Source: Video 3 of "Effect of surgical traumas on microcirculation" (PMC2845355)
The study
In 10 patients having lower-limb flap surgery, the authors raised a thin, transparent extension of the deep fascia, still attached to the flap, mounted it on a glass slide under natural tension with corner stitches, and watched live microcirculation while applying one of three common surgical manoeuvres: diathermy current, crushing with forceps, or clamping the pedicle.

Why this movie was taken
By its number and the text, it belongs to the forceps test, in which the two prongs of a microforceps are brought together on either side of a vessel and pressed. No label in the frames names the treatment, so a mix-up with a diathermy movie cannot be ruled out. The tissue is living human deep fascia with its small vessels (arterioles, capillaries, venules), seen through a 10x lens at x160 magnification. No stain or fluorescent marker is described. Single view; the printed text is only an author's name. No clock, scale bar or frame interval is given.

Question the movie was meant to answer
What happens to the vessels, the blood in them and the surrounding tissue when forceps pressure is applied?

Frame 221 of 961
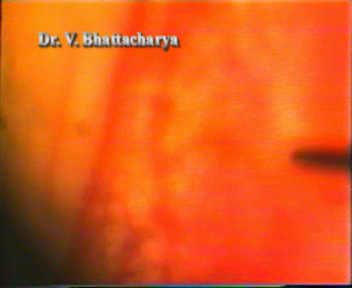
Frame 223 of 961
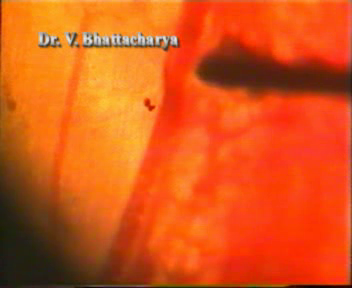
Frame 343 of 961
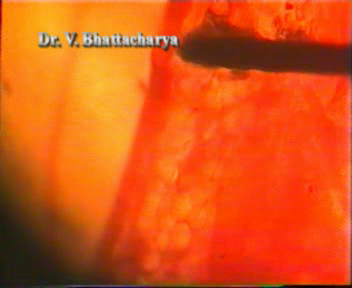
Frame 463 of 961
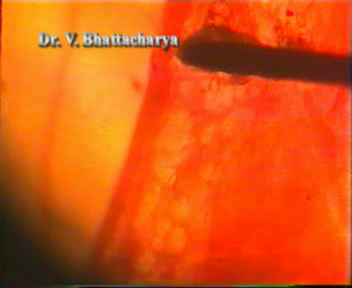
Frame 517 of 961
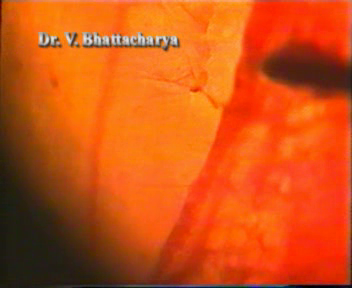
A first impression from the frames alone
Blood reverses and creeps back toward the treated site before movement is lost. Seen: pale gaps that ran toward the shaded end at about one vessel width per 8-14 frames drift back toward the tip after the cut, at about one-eighth of that speed until about frame 421. No movement is detected in 437-463, and neighbouring fat cells show no such drift. Inference: the driving pressure is gone and blood is drawn back by downstream pressure, a side branch or breach, or elastic recoil of a blocked segment. A simple plug predicts rapid standstill, so nearly 200 frames of backflow need somewhere for the blood to go. The background does not describe this phase, although the onset is hidden by the cut.

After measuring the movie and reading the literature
Blood creeps backward toward a burnt vessel site
In one filmed vessel beside a heated-needle injury, blood that had flowed away from the site was later seen creeping slowly back toward it for about 200 frames, before almost stopping.

The backward creep is real in the one vessel where it can be measured. I registered each frame to the fat cells beside the vessel and plotted brightness along it against time. Before treatment, bands run away from the future treated site at 1.3-1.8 px/frame. After the cut at frame 223 they run the opposite way, at 0.16-0.32 px/frame, in 8 of 8 time blocks from 231 to 437, while a strip of fat reads zero in 10 of 10. Bands can be followed for up to 35 px; fat landmarks move 0-3 px. Registration mattered, because the tissue slid about 35 px.

Several measurements limit this. Beside the tip only 1 of 8 blocks excludes zero, against 7 of 8 farther away. The speed does not fall steadily: the last moving block, partly defocused, reads 0.30. After 437 motion is 0.06 or so, hardly above fat ridges, so full arrest is not proven. A pause at 223-235 is probable but rests on seven frames. Whether the stop is gradual or sudden stays open.

The treatment is almost surely not forceps. By eye, Fig. 2b, a diathermy panel, shows the same rent, char and debris as the end of this movie. The current itself is never seen; it falls in the cut.

The cause is untested. Loss of upstream pressure with an outlet near the tip, fed from vessels beyond, fits best. The authors mark a wall rent here, but I saw no blood leave. Recoil of a closed segment remains possible: early bands slow toward the tip, later blocks do not. Needle withdrawal is unlikely in focused frames.

Vessel identity is the main weakness. A spot and the thin neighbouring vessel keep their spacing (57-60 px), but the gap to the marginal vessel grew from about 51 to 85-90 px and the fat pattern does not visibly match. Shrinkage could do this; another vessel is not excluded.

No other movie repeats it: 0 of 3, none testable. Two were measured, one seen only as stills. The paper, with all four figures opened, reports only that flow stopped. The nearest paper I opened describes reversal in mouse skin vessels connected to laser-ablated ones. What is left as new is one human example with a brief, slow drift toward the injury. An uncut recording with side branches and the rent in focus would test it.

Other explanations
1. Elastic or thermal recoil of a closed segment (about 22%). For: slow drift; one early set of bands slows toward the tip (-0.17, -0.24, -0.29 from near to far); in 297-345 near is slower than far. Against: 345-393 shows no such fall; near intervals too wide to settle it.
2. A different vessel or segment whose ordinary flow runs this way (about 15%). For: fat pattern does not visibly match; gap from thin to marginal vessel about 51 px before, about 85-90 px after. Against: spot-to-thin-vessel gap 57-60 px in both, same margin and slope, decay to near zero.
3. Suction or pressure by the needle (about 5%). Against: tip and tissue move together in focused frames, no withdrawal near 235. For: 4-5 px relative shifts at 295 and 427, both defocused; steady pressure is invisible.
4. Drift, focus or compression (about 3%). Against: fat control zero in 10 of 10 blocks, parallel bands.

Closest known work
Nearest opened: PMC11021487, laser ablation of mouse skin microvessels. Same: flow stops in ablated segments and reverses in connected arteries and veins. Different, and all that is left as new: one human fascia vessel, diathermy, slow and brief backward drift toward the injury that nearly stops within the clip. PMC2845355, the source (opened): end-state arrest only. PMC3197572 (search listing only, not opened): laser rupture of a cortical arteriole. PMC1324794 (from memory, could not be opened): a lead only. The search was limited to open papers, titles and abstracts.

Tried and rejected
Stage drift: rejected by the fat control. Needle withdrawal: no relative tip motion in focused frames. Thin left vessel as direction control: unreadable. Width over time to test filling: edge finding unstable, unused. Taper to separate leak from recoil: inconclusive. Flow in 667-949: no moving bands, but static texture makes this weak. Not run: tracking of blood leaving the rent, side branches, current onset; the footage does not show them in focus. The first clamp-movie plots read the wrong image stack; redone in a check.

